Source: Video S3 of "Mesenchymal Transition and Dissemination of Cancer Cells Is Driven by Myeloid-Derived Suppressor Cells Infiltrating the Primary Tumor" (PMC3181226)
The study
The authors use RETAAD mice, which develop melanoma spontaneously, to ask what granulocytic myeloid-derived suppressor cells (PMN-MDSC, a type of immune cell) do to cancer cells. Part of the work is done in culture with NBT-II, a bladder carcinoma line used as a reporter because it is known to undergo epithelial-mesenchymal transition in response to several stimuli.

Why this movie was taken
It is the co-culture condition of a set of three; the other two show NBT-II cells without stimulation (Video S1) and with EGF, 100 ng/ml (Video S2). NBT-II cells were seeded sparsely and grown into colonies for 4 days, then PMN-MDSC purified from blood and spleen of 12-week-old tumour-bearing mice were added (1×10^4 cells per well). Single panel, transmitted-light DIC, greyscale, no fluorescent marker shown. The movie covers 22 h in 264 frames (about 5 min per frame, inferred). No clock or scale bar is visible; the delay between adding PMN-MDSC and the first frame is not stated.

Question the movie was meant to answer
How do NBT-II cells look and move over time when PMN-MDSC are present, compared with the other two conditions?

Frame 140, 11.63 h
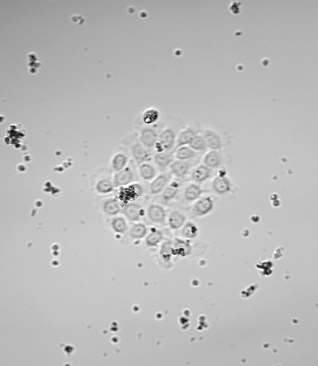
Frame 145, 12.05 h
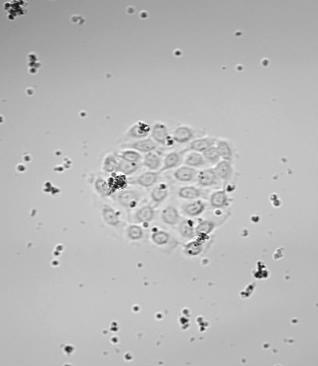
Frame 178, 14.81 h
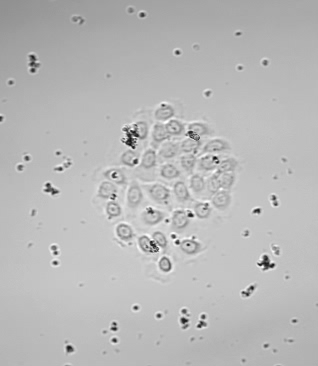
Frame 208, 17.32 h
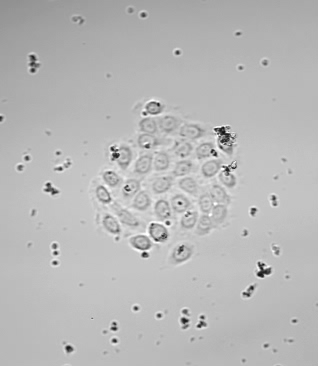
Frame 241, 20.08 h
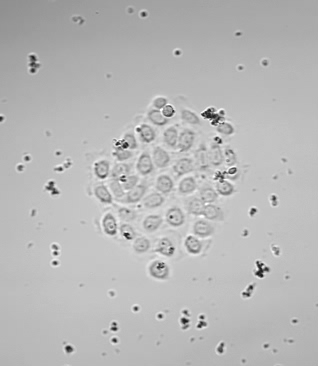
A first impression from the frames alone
Dark bodies over carcinoma nuclei may be engulfed PMN-MDSC. Seen: early PMN-MDSC lie as distinct round cells on the island. From about 12 to 15 h many carcinoma cells instead carry one to three small dark, often lobed bodies within their own outline, which travel with the nucleus. One lower-margin cell keeps its body for about four hours and through mitosis. Another cell appears to keep a compact spot from about 17.6 to 22 h. Established knowledge: carcinoma cells can engulf neutrophils or apoptotic cells, and dying neutrophils condense. Inference: some contacts may end in efferocytosis or cell-in-cell uptake, which could deliver immune-cell material or proteases and alter the carcinoma cell. That would be a different route from secreted factors. DIC in one plane cannot separate inside from on top.

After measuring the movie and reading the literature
Immune-cell remains ride on dividing cancer cells
Small dark bodies, probably remains of added immune cells, ride over cancer-cell nuclei for hours; in three of five carrier cells seen to divide the bodies ended outside the cell outline, in one they stayed within it and one could not be scored, so swallowing is neither shown nor excluded.

Whether any immune-cell body is inside a carcinoma cell cannot be tested in this single-plane, unlabelled movie. What can be tested is whether the bodies are there, where they come from, and where they lie when their carriers divide.

They are there. Strong dark spots, matched for contrast, number 1.28-1.66 per 1,000 px of island, against 0-0.26 in the untreated and EGF movies. Drift and repeated frames do not explain them.

The clearest compact spot starts in the gap beside a cell at frames 183-188, reaches the cell's oval outline at 191-193, and stays with that cell for about 71 frames, 5.9 h. It is acquired, so it is not a nucleolus. It is small, 8-16 px, but similar small objects lie off the island too, so size does not show digestion.

A dividing cell rounds up and gives a sharp edge, which makes division a partial test. Of five dividing carriers picked by eye, three end with bodies outside the outline. In two of them the bodies are outside while the mother cell is still round: the second cluster at 232-239 and a bead at 246-250 that later lies over a daughter's centre. The third is the lower-margin cluster cited by the first reader; it lay within the rounded outline at 246-248, then in the notch between daughters, then outside one of them. Expulsion is possible there. The fourth carrier goes the other way: a body at its tip moves within the outline as it rounds at 207-212, and bodies lie over a daughter at 215-216. The fifth, heavily loaded, could not be scored.

So surface or between-cell carriage is the better account of the bodies followed, at about 60%, and uptake of a minority at about 30%. The compact spot's host never divides; its retention and modest darkness loss allow uptake, while its excursion to or past the rim at 220-228 and unchanged area do not require it. Effects on the carcinoma cell are untested.

The paper does not describe uptake in any passage found. Its Fig 6A, 7B and S7 show unremarked puncta over nuclei that are not z-resolved, and its inhibitor results favour soluble factors for EMT. Neutrophils inside carcinoma cells have been shown with labels and confocal imaging in another co-culture (PMC7593655). What remains here is an ordinary co-culture observation with an undecided reading; membrane-labelled z-stacks would settle it.

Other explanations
(a) Engulfment of a minority of bodies, about 30%. For: the compact spot's arrival, 5.9 h retention, co-movement and modest darkness loss; carrier 4. Against: no area loss, excursion to or past the rim at 220-228, no phagosome halo identified; 3 of 5 dividing carriers end with bodies outside.
(b) Engulfment of most bodies, about 10%. Against: the same 3 of 5, with expulsion needed to explain carrier 3 and two carriers outside already at rounding.
(c) Nucleoli, vacuoles or pigment, under 5%: spot came from outside; nucleoli fainter; controls nearly lack such spots.
(d) Imaging artefact, under 2%.
(e) Live PMN-MDSC moving on or between cells: probably true for at least one elongated body at 252-264; overlaps the best account.

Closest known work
Nearest: PMC7593655 (Fan 2020; opened by passages): neutrophils co-cultured with H157 buccal carcinoma, differentially labelled, confocal, reported inside tumour cells. Same: neutrophil-carcinoma co-culture. Differs: human cells, fixed cytospins, labelled enclosure. Left as new here: only unlabelled time-lapse of bodies' positions through five host divisions, in mouse PMN-MDSC with rat NBT-II.
PMC11816126 (review; passages): lists neutrophil engulfment in many carcinomas.
PMC3610684 (Chen 2013; passages): immune-in-tumour structures in many lines; myeloid HL-60/U937 mostly did not enter; internalised cells can disturb cytokinesis.
PMC8978967 (bladder carcinoma neutrophils; opened, no match for engulfment).
Abstract only: PMC6260552, PMC8401061, both neutrophils in squamous carcinoma; PMC11191284, neutrophil adhesion to breast cancer cells via CD11b-ICAM1.

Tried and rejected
Nucleolus/vacuole, drift and repeated frames: rejected. First backward tracker jumped targets before about frame 184, so origin from a particular whole PMN-MDSC is not claimed. Automatic tracking of 44 on-island blobs merged into aggregates: no population fraction is claimed. Raw spot counts depended on contrast and were replaced. One crop missed its target (third sheet). Shrinkage: darkness falls modestly, area does not, focus change not excluded. An earlier draft of this report counted three dividing carriers and left out carrier 4, whose body stayed within the outline; it is now counted.

